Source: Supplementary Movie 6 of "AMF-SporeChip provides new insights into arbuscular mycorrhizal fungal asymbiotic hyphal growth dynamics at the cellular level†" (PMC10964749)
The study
The authors built a transparent PDMS-on-glass microfluidic device that traps spores of arbuscular mycorrhizal fungi and lets the much thinner hyphae grow into a shallow, liquid-filled zone containing obstacles or lanes. They film germination and the growth of asymbiotic hyphae (no host root present) when these meet physical structures.

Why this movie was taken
Most of the work uses Rhizophagus; here the device was modified, with a spore-trapping region about 350 µm high, to take the much larger spores of Gigaspora margarita (BEG 34). A hypha is filmed in a lane-type channel that is closed at one end. In the frames, the channel walls are the thin outlines; the open end is at left and the pointed closed end at right. Single panel, phase contrast, greyscale, with no fluorescent marker. One image every 20 min; the printed clock (hh:mm:ss) runs from 00:00:00 to 26:20:00. Scale bar 150 µm.

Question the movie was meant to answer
How does a G. margarita hypha behave over about a day in a channel with a closed end?

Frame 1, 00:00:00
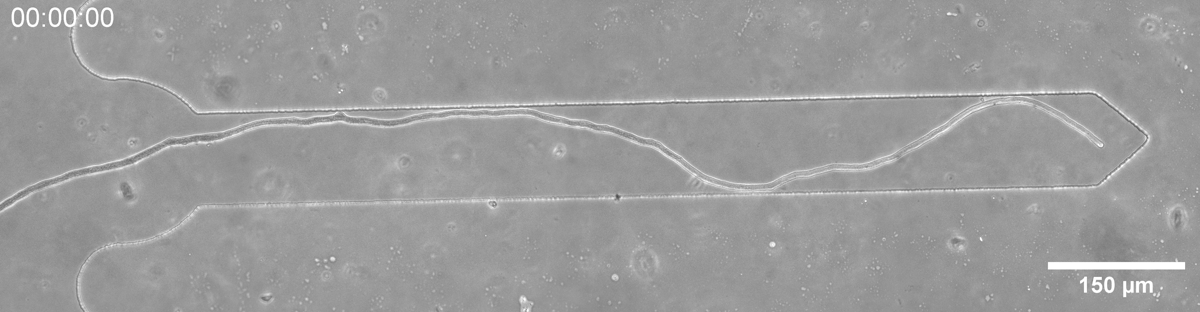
The subject is a single germ-tube hypha of *Gigaspora margarita*, an obligate symbiont growing without a host root and therefore probably living on its spore's lipid and carbohydrate reserves. AM fungal hyphae are normally coenocytic: many nuclei share one continuous cytoplasm, and streaming carries organelles and reserves toward the front. Growth is confined to the apex, where turgor stretches a newly secreted, pliable wall while vesicles deliver membrane and wall-building enzymes; behind it the wall stiffens, so the tube's shape records where the tip has been.

That record shows a tip that has already explored most of the lane. The hypha, roughly 8–10 µm wide, entered at the open end, followed one side wall, crossed to the opposite wall and returned, leaving each wall again, so contact deflects the apex without holding it permanently. No cross-wall or full branch is evident; the only side feature is a bump a few micrometres high near the lane entrance, facing the adjacent side wall, which may be a branch bud or just an irregularity. The rounded, intact apex now lies in open medium about 50 µm from the pointed end, angled toward one of its oblique walls. One frame cannot prove that it is extending.

The experiment asks what follows when forward space runs out: the tip could slide and turn back, stall, or give way to branches behind it, perhaps with cytoplasm withdrawn and septa laid down.

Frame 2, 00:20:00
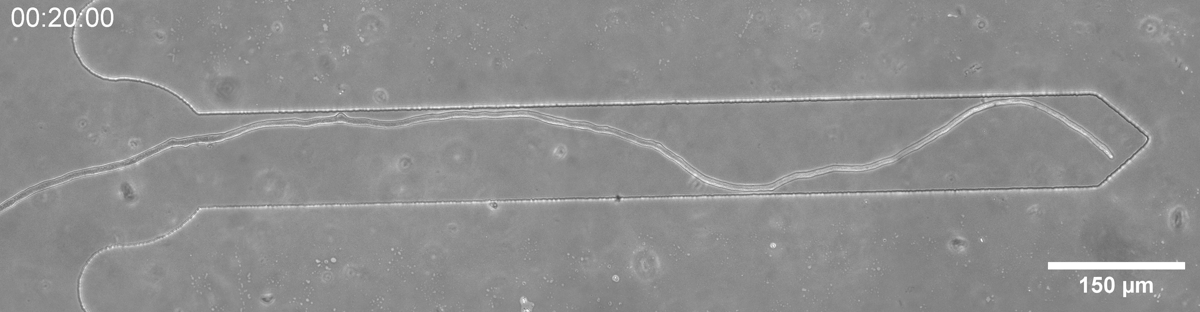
The hypha is alive and extending: its apex has added about 17 µm of new tube in 20 minutes, an average of roughly 0.8 µm per minute, while the bends behind it keep their positions against the channel walls. This supports growth by wall addition at the tip rather than the whole filament being pushed forward. Underneath, vesicle delivery and turgor are probably still balanced, since the new segment continues at about the same width with a smooth, intact apex.

The tip keeps its heading through open medium, curving only slightly, and now lies about 13 µm short of one oblique end wall, facing it almost head-on. It shows no turn away before contact, so there is no sign yet that it senses the barrier at a distance. At this pace it should touch within about 20 minutes. The brighter interior is probably a focus shift, because the channel outlines change too, so it says nothing about cytoplasm.

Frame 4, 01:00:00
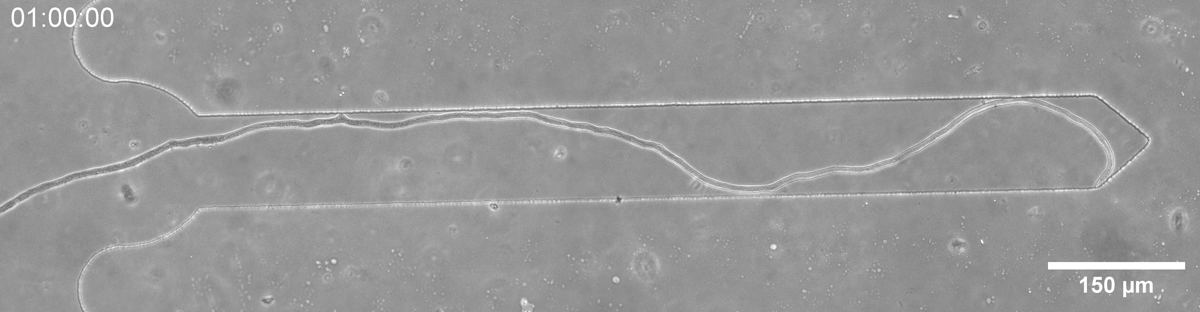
The hypha meets the end wall and keeps growing, turning the dead end into a deflection. It touches by 00:40, as expected, nearly perpendicular but tilted slightly toward the side-wall corner. By 01:00 the apex has slid along the oblique wall into that corner, through roughly a right angle, and now points partly back toward the open end. About 14 µm is added up to contact and some 25 µm after it, so at this sampling there is no stall, and no branch appears.

The newest stretch of tube also bows outward by several micrometres and lifts off its first contact point, while older bends stay put. This suggests the extending apex pushes on the wall and the young, flexible tube behind it buckles. Mechanical steering would then suffice for the turn, although contact could also shift the site of vesicle delivery; phase contrast cannot separate these. The next test is whether the tip slips out of the corner along the side wall.

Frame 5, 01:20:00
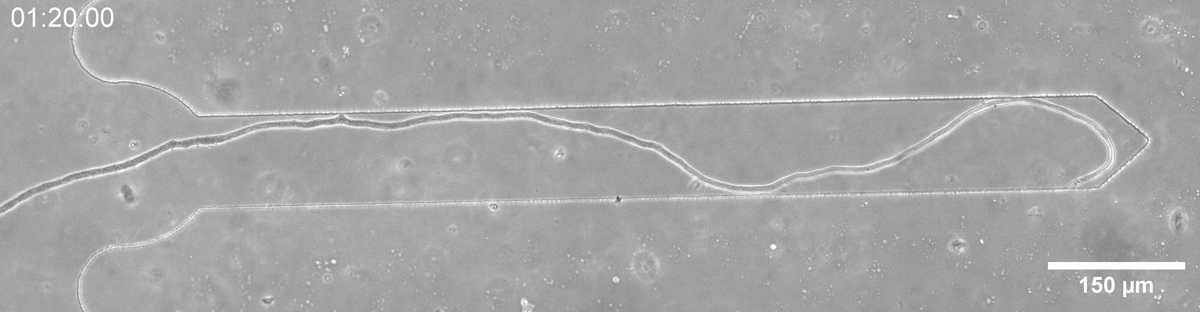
The hypha escapes the corner and reverses course. Its apex has slipped about 21 µm along the side wall and now heads back toward the open end, which answers the last note's question. Growth averages roughly 1 µm per minute, similar to the previous interval, so the second contact brings no visible stall. Turgor and wall delivery at the tip are therefore probably still well matched, with no branch needed to find a way out.

The young tube that lay against the oblique wall has lifted off by roughly 6–9 µm and now cuts across the corner, with only the tip region meeting the side wall at a shallow angle. The older arc above has barely moved. This strengthens the mechanical reading: the apex pushes on the side wall, and the still-pliable tube behind it bends away. Granular contents now show just behind the apex, probably organelles or reserve droplets, although a focus change could also have revealed them.

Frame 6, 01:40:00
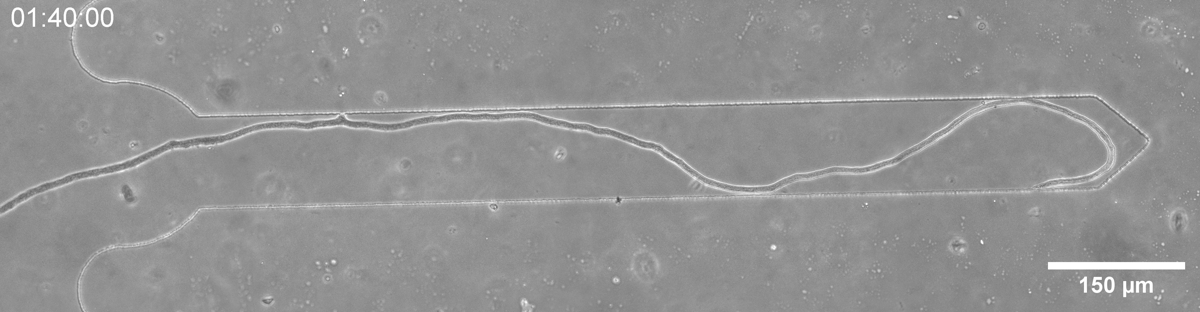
The hypha completes its U-turn and speeds up: its apex adds roughly 35–40 µm along the side wall toward the open end, nearly 2 µm per minute and about twice the recent pace. The tip now meets the wall at a shallow angle, so it probably slides with little resistance and turgor-driven extension is less opposed, though normal fluctuation in vesicle supply could give the same jump. The bend behind it largely keeps its shape, as if that wall is stiffening.

The trunk at the lane entrance stays in place and densely granular, so the turn has cost no visible cytoplasmic withdrawal there; growth at the tip is probably still fed from behind through a continuous cytoplasm.

Far back on the older tube, where it runs near the opposite side wall, a small projection stands out more clearly than before. It could be an incipient lateral branch, which would need a second growth site, but a wall irregularity or debris is equally possible until it lengthens.

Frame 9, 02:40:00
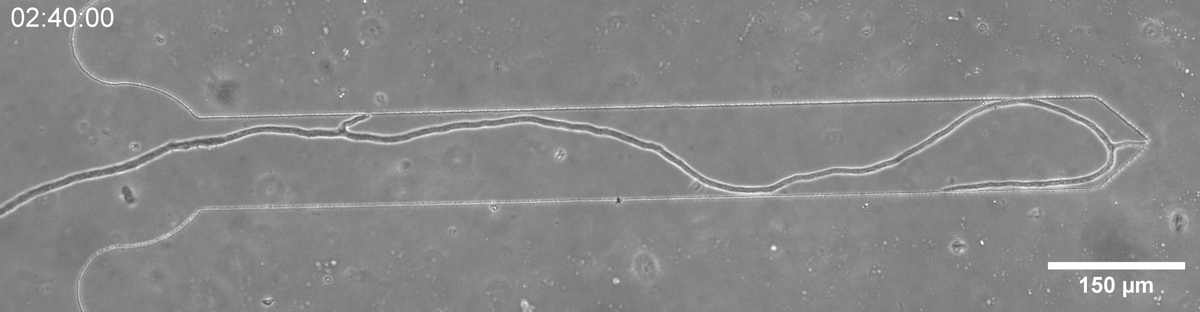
The hypha switches from a single growing apex to three. The projection far back on the older tube was indeed an incipient lateral branch. It starts in contact with the nearby side wall, and as it lengthens it first pushes its own parent about 11–14 µm away from that wall between 01:40 and 02:40, then bends along the wall toward the closed end. Turgor in the new branch is thus probably bending older, stiffer tube. A second branch starts as a small bulge on the outer side of the U-turn by 02:00, is about 12 µm long by 02:20, and then grows roughly 25 µm in 20 minutes, reaching the pointed end. Both branches are thinner than the parent.

Meanwhile the original apex adds about 100 µm along the side wall toward the open end, slowing perhaps from 2 to 1.5 µm per minute. Branching therefore neither replaces a failed tip nor serves as the escape route, since both new apices head deeper into the dead end. Each must locally soften stiffened wall and recruit its own vesicle supply. Membrane stress or vesicle build-up at the bend might favour that site, but one branch cannot establish this.

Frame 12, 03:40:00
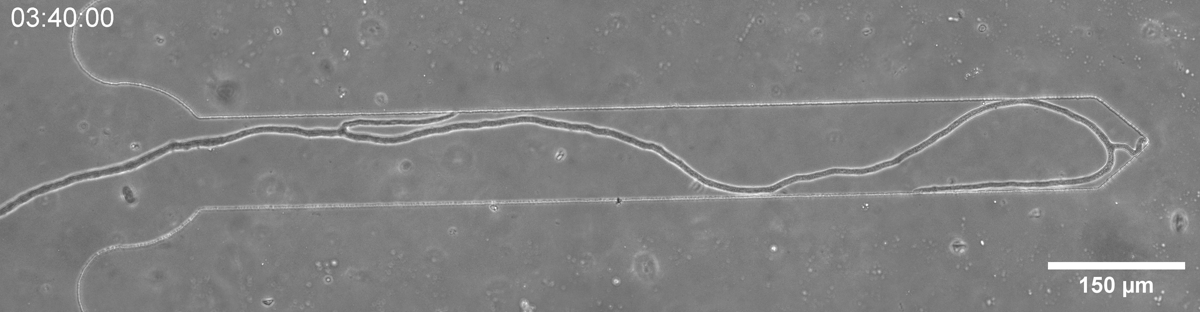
The fungus shifts most of its extension from the original apex to the branch near the lane entrance. The old leader, though running freely along the side wall, slows from about 1.5 to roughly 0.5 µm per minute, adding only about 30 µm in the hour. The entrance branch adds close to 100 µm, with its 20-minute gains rising from about 27 to 36 µm. All apices probably draw on one cytoplasm, so the branch nearer the spore may be intercepting vesicles and reserves. The timing fits that competition but does not prove it. The trunk stays granular and in place, so there is no sign of cytoplasmic withdrawal.

The end branch buckles by 03:00 and its tip hooks within the pointed end, then barely changes. It probably keeps pushing for a while, but finds no surface to slide along. The entrance branch, meeting its wall obliquely, slides onward while its young tube lifts off behind the tip, as the leader's did. Contact geometry thus seems to separate deflection from trapping.

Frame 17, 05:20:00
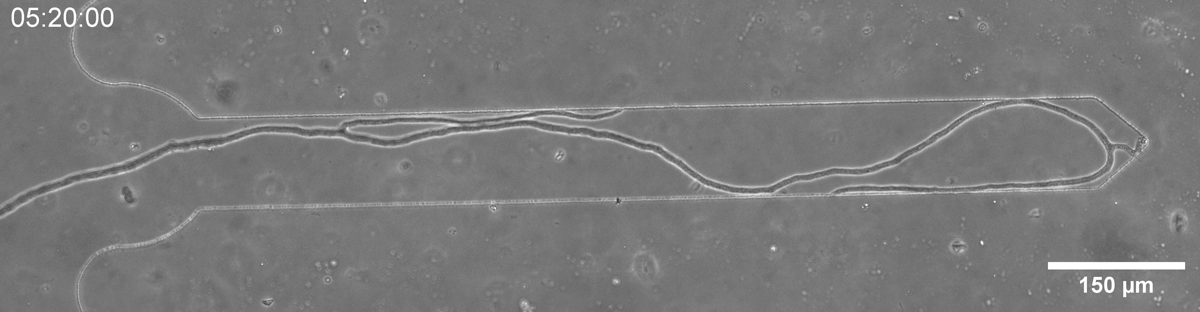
The fungus now sustains two fast apices at once, which weakens the earlier idea that the entrance branch starves the old leader. The branch holds a steady 1.7–1.9 µm per minute, adding about 180 µm, while the leader recovers from roughly 0.5 to 0.9 µm per minute, advancing some 95 µm toward the open end. Vesicle supply is therefore probably adequate for both, and the leader's slowdown may have been a temporary fluctuation. The end branch still shows no net growth.

The entrance branch threads between the side wall and its own parent without slowing, then continues past the parent's crest. By 05:20 its young tube bows about 9 µm off the wall where its tip had lain 20 minutes before, repeating the slide-and-buckle pattern. The two hyphae run side by side with no visible fusion bridge, though phase contrast could miss one. The leader is now about 50 µm from where the parent meets its wall, so self-contact comes next.

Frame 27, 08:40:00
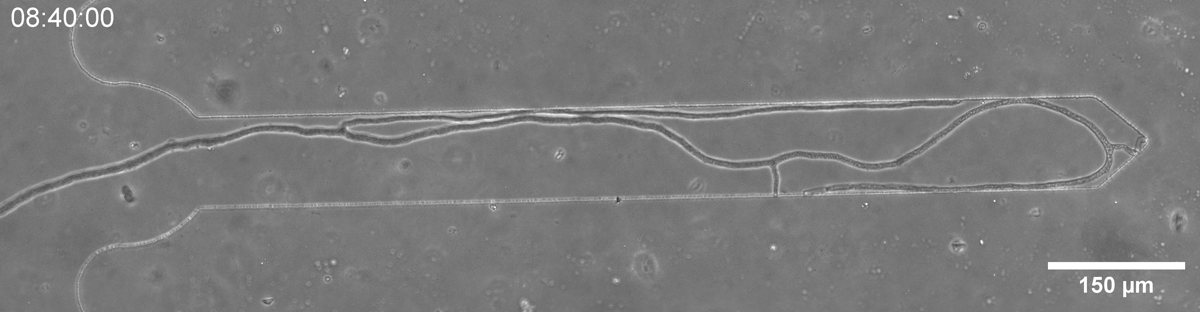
The fungus drops its old leader and opens a fourth growth site that jacks up its own parent hypha. The leader adds about 25–30 µm by 06:00, then halts near the parent's bend, so the self-contact I predicted has not happened and its recovery was brief. Its contents turn mottled, and from about 08:20 a narrow dark band crosses the tube some 25 µm behind the tip, between a paler end and granular contents: probably a first cross-wall, sealing off a tip that is losing cytoplasm. Meanwhile the entrance branch holds 1.8–2.1 µm per minute, reaching the far arch of the loop, so competition for supplies is plausible again, though unproven.

By 07:00 a new lateral emerges from the bend, facing the wall nearly head-on. Its tip stays pinned, so its extension lifts the parent about 25 µm, at roughly 0.4 µm per minute until 08:00 and then far more slowly. Turgor thus does work against the parent's bending resistance, and rising load probably slows the branch. Stiffened wall fixes a hypha's length but still bends: a long stretch of parent shifts across the lane, pressing toward the entrance branch.

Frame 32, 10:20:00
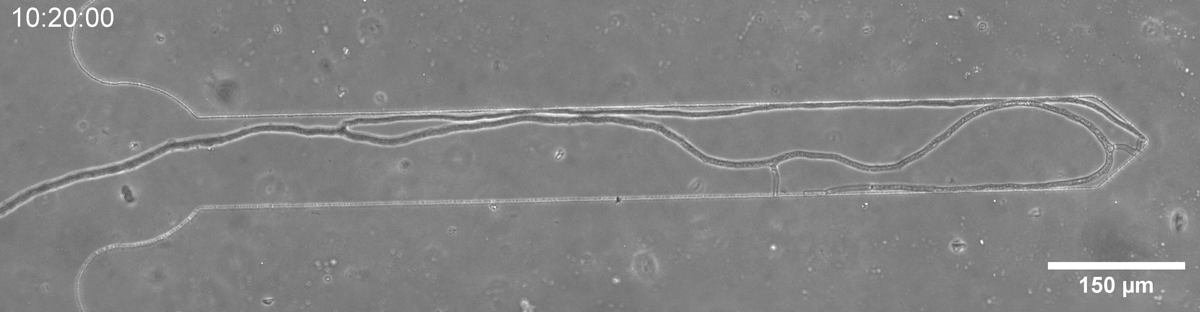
The fungus concentrates its growth in one apex while withdrawing cytoplasm from its failed ones. The entrance branch squeezes between the side wall and the parent's arch without slowing, holding about 2 µm per minute for some 200 µm. By 10:00 it meets the oblique end wall, deflects and slides; its young tube lifts off the corner, and by 10:20 the tip enters the same pointed end that trapped the end branch.

That end branch loses its granular contents between 09:40 and 10:00, leaving a clear tube. The pinned lateral empties just afterwards, by 10:20, down to a narrow cross-band near its base that is probably a septum. In the old leader the granular contents step back almost 50 µm from the earlier cross-band and end at a sharp new boundary, perhaps a second septum. In other work, cut *Gigaspora* hyphae that failed to make new tips under a fungicide also drew their cytoplasm back and laid down many septa (PMC7989550). Recycling probably spares finite spore reserves, though its contribution to this apex is unproven. The parent stays lifted, so the pinned tube's wall may still prop it, or the parent's bend has set.

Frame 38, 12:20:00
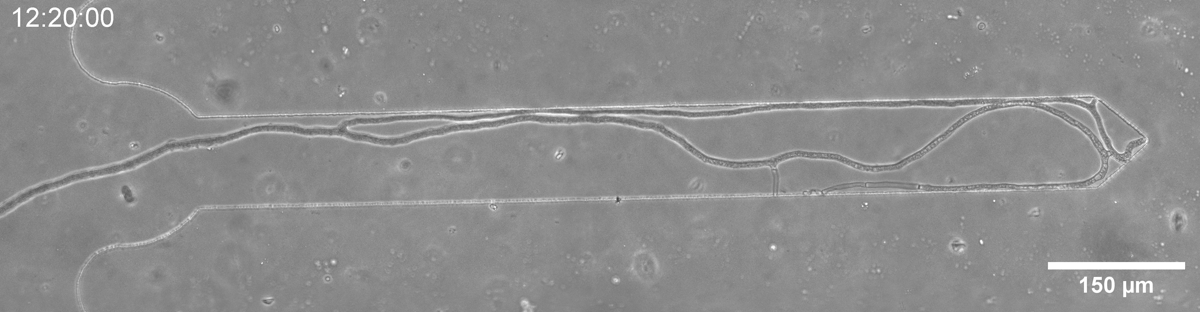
The fungus's last fast apex is now trapped. The entrance branch, which had advanced at about 2 µm per minute, hooks within the pointed end by about 11:00 and adds perhaps 20–30 µm over the two hours. Its tip stays pinned while the tube behind bows away from the oblique wall toward the parent's U-turn, so turgor probably still drives some wall extension, but the new length goes into buckling. Sliding thus gives way to trapping once both walls converge on the apex, as happened to the end branch.

By 12:20 the bow jumps outward, and a short stub appears on the outside of the branch's bend, facing the corner. It is probably a new lateral pushing the tube off the wall, repeating the earlier jacking, though sudden buckling could also move it. The parent's U-turn shifts with it, and the old leader slides about 5 µm lengthwise along its wall.

In that leader the cytoplasm gives up another length of tube: by 12:00 the granular contents have stepped back roughly 55 µm, and a cross-wall stands at the new front by 12:20. Retraction therefore proceeds in steps, each probably sealed, rather than by gradual fading. The loop behind it still holds granular contents, and the trunk stays dense, so reserves probably remain available for new growth sites.

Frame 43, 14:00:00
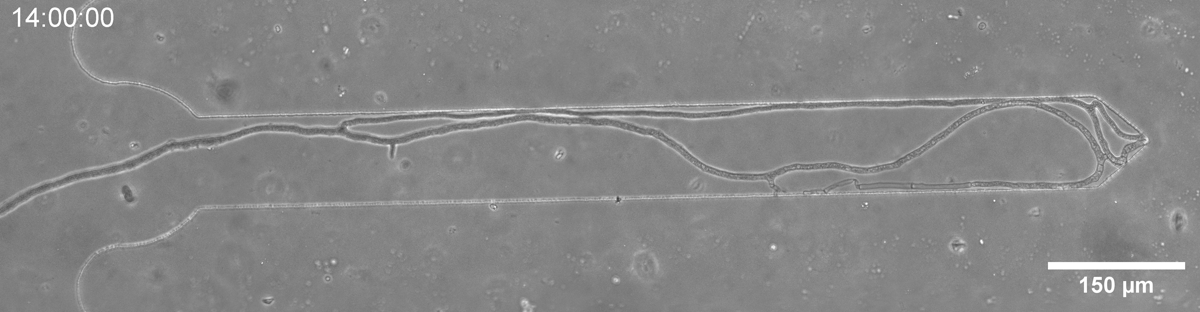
The fungus answers its trapped leader with two more branches. The stub on the entrance branch's bend is confirmed as a lateral: deflected along the oblique wall, it grows about 1.5 µm per minute and enters the pointed end by about 13:20. There its tip too is pinned, and the tube only bows away from the wall, so the geometry has now trapped three apices.

Two emptied tubes give way. By 12:40 the old leader's cleared end folds into a sharp kink as the tube behind it is pushed about 10 µm lengthwise from the shifted U-turn. Between 13:20 and 13:40 the pale prop under the lifted parent folds too, and the parent drops some 15 µm back toward the side wall. The prop, not a set bend, was therefore holding much of the lift. Both tubes fold beyond the cross-walls that cut them off, so lost turgor probably left only bare wall to resist the load.

The old leader's contents meanwhile step back another 55 µm by 13:40, with a cross-wall at the new front by 14:00. By then a new lateral, about 15 µm long, projects from the parent near the lane entrance, on the convex side of a curve, as several earlier branches did. It arises near the densely granular trunk, where supply is probably best, and faces open lane.

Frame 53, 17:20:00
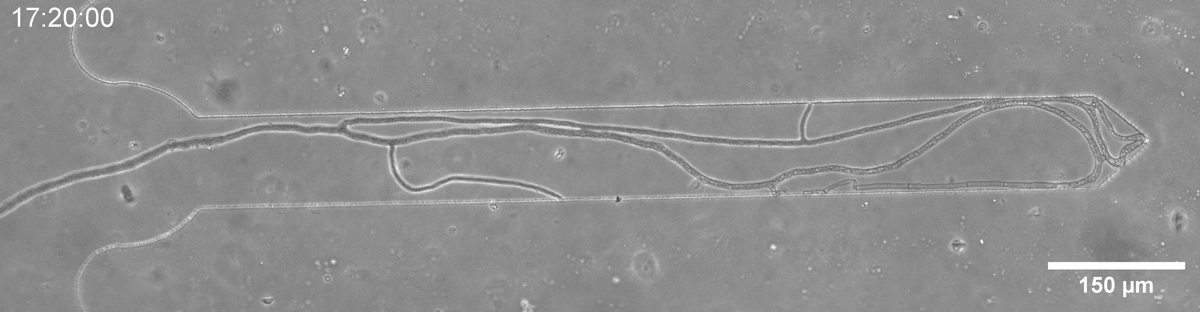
The fungus withdraws from its old leader while investing in two side branches. The leader's contents step back about 35 µm around 15:20, and a further cross-wall stands at the new front by 15:40, joining those already left along the emptied tube. Between 17:00 and 17:20 the contents retreat roughly another 50 µm, toward the U-turn. The steps follow one another at intervals of about two hours, so retraction and septation seem to be paced, probably saving cytoplasm for reuse.

The lateral near the lane entrance crosses open medium, meets the opposite side wall around 15:00 and slides at about 1.3 µm per minute, its young tube bowing off behind. It too turns toward the closed end.

By 16:00 a second lateral has emerged mid-lane from the entrance branch, facing the adjacent wall. Its tip stays pinned, so it lifts the branch about 40 µm, mostly before 16:40, repeating the earlier jacking and its slowdown. Both laterals meet walls nearly head-on, so contact angle alone does not decide the outcome; the longer free tube probably flexes enough to let its tip slide.

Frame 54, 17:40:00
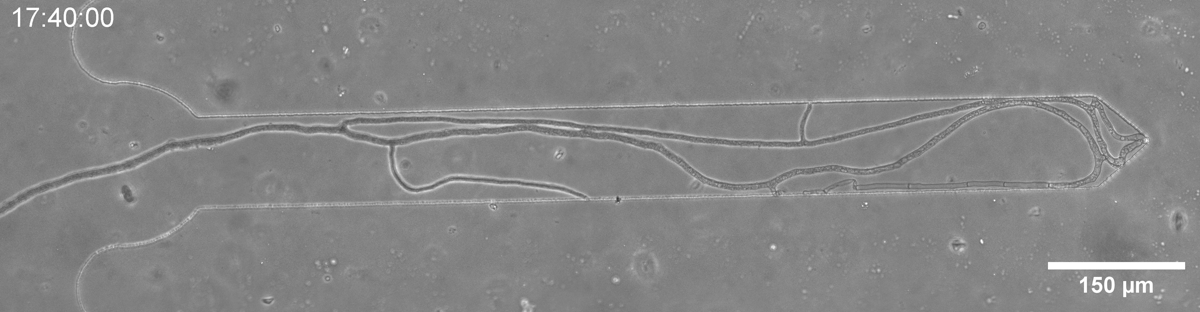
The fungus walls off another length of its old leader, probably securing the cytoplasm it has just withdrawn. A new cross-wall appears about 50 µm short of the corner, where at 17:20 only a boundary separated cleared tube from granular contents. That boundary has hardly moved since, so the retreat seems to pause while the septum forms, within one 20-minute interval. With the series of earlier cross-walls further out, mostly 35–55 µm apart, this supports stepwise withdrawal and sealing rather than continuous leakage. Wall material is probably deposited inward across the tube at the retreating front; the septum would then isolate the empty part and help the living side keep its turgor. The U-turn behind it remains granular.

Meanwhile the lateral near the lane entrance adds about 27 µm along its side wall, roughly 1.3 µm per minute, matching its earlier pace. Growth and retraction thus run simultaneously in different parts of the network, though direct transfer of recovered material to this tip is unproven. The pinned mid-lane lateral produces no further clear lift.

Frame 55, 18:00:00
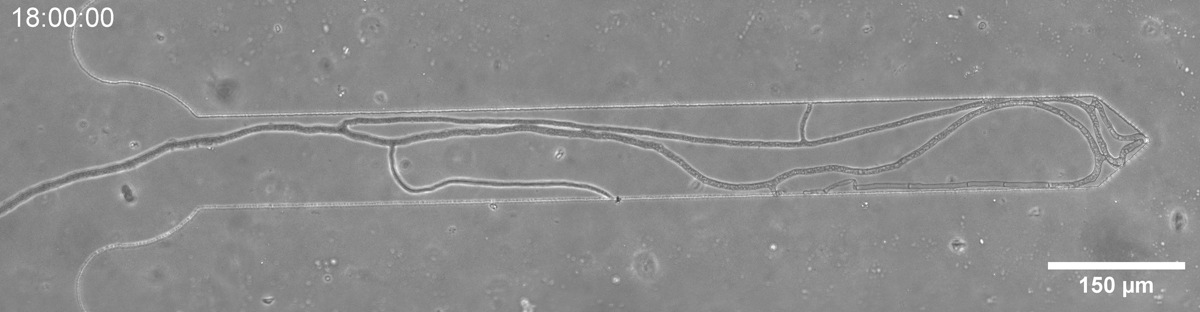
The lateral near the lane entrance keeps extending toward the closed end, but more of its new length now goes into bending. Its tip slides about 26–30 µm along the side wall, an average near 1.4 µm per minute, so the pace holds. The tube just behind, which lay at the wall at 17:40, now arches some 12–15 µm clear, and the tip meets the wall more steeply. The older part of the bow settles by a few micrometres, as if the compressed tube is shifting its bend forward into the younger, more pliable wall. Turgor-driven growth probably pushes against wall friction, with a small dark body at the contact point perhaps adding resistance; a steepening angle makes slipping harder, so pinning is now a possibility.

The old leader's cleared zone and septa show no further retreat, suggesting the new cross-wall is holding. The pinned mid-lane lateral is unchanged, and the trunk remains granular, so this apex is probably still well supplied.

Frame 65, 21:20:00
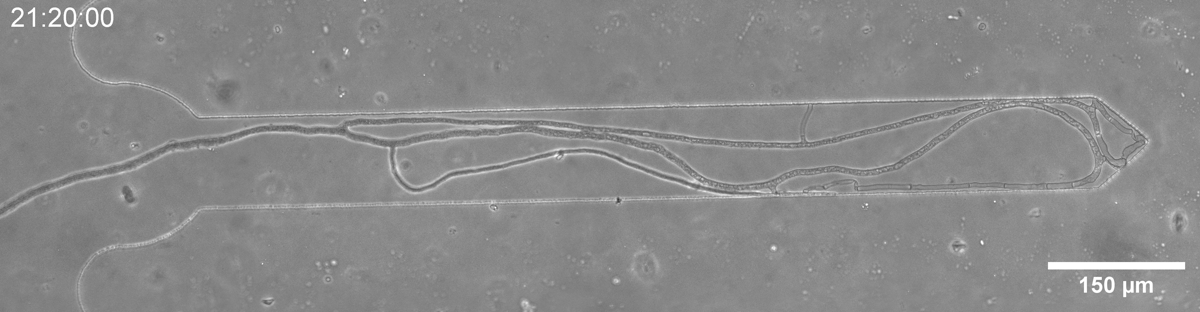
The lateral near the lane entrance avoids the pinning I considered possible. Its tip slides on past the small dark body at about 1.1–1.4 µm per minute, so resistance there slows it only slightly. Its free tube arches roughly 35 µm off the wall by 19:40, then barely moves, perhaps because the older wall has stiffened or a particle at its crest braces it. The tip passes under the parent's lower bend and then, by 21:00, between the side wall and the old leader's emptied end, which it nudges aside; in the last 20 minutes it slows to about 0.9 µm per minute.

Retraction meanwhile reaches every failed tip. The old leader gains a cross-wall near the corner by 19:20, the stretch beyond it clears by 19:40, and by 21:20 clearing enters the U-turn. The pinned mid-lane lateral empties from 19:40 and a septum forms near its base; its parent drops only slightly, so bare wall still props it for now. The two tips in the pointed end empty from about 18:40, and by 20:40 the entrance branch has cleared back past its bend, with cross-walls left behind, while the end of its emptied lateral crumples. Growth in one apex and stepwise withdrawal elsewhere thus run together. The trunk stays densely granular, consistent with continued supply to the active lateral.

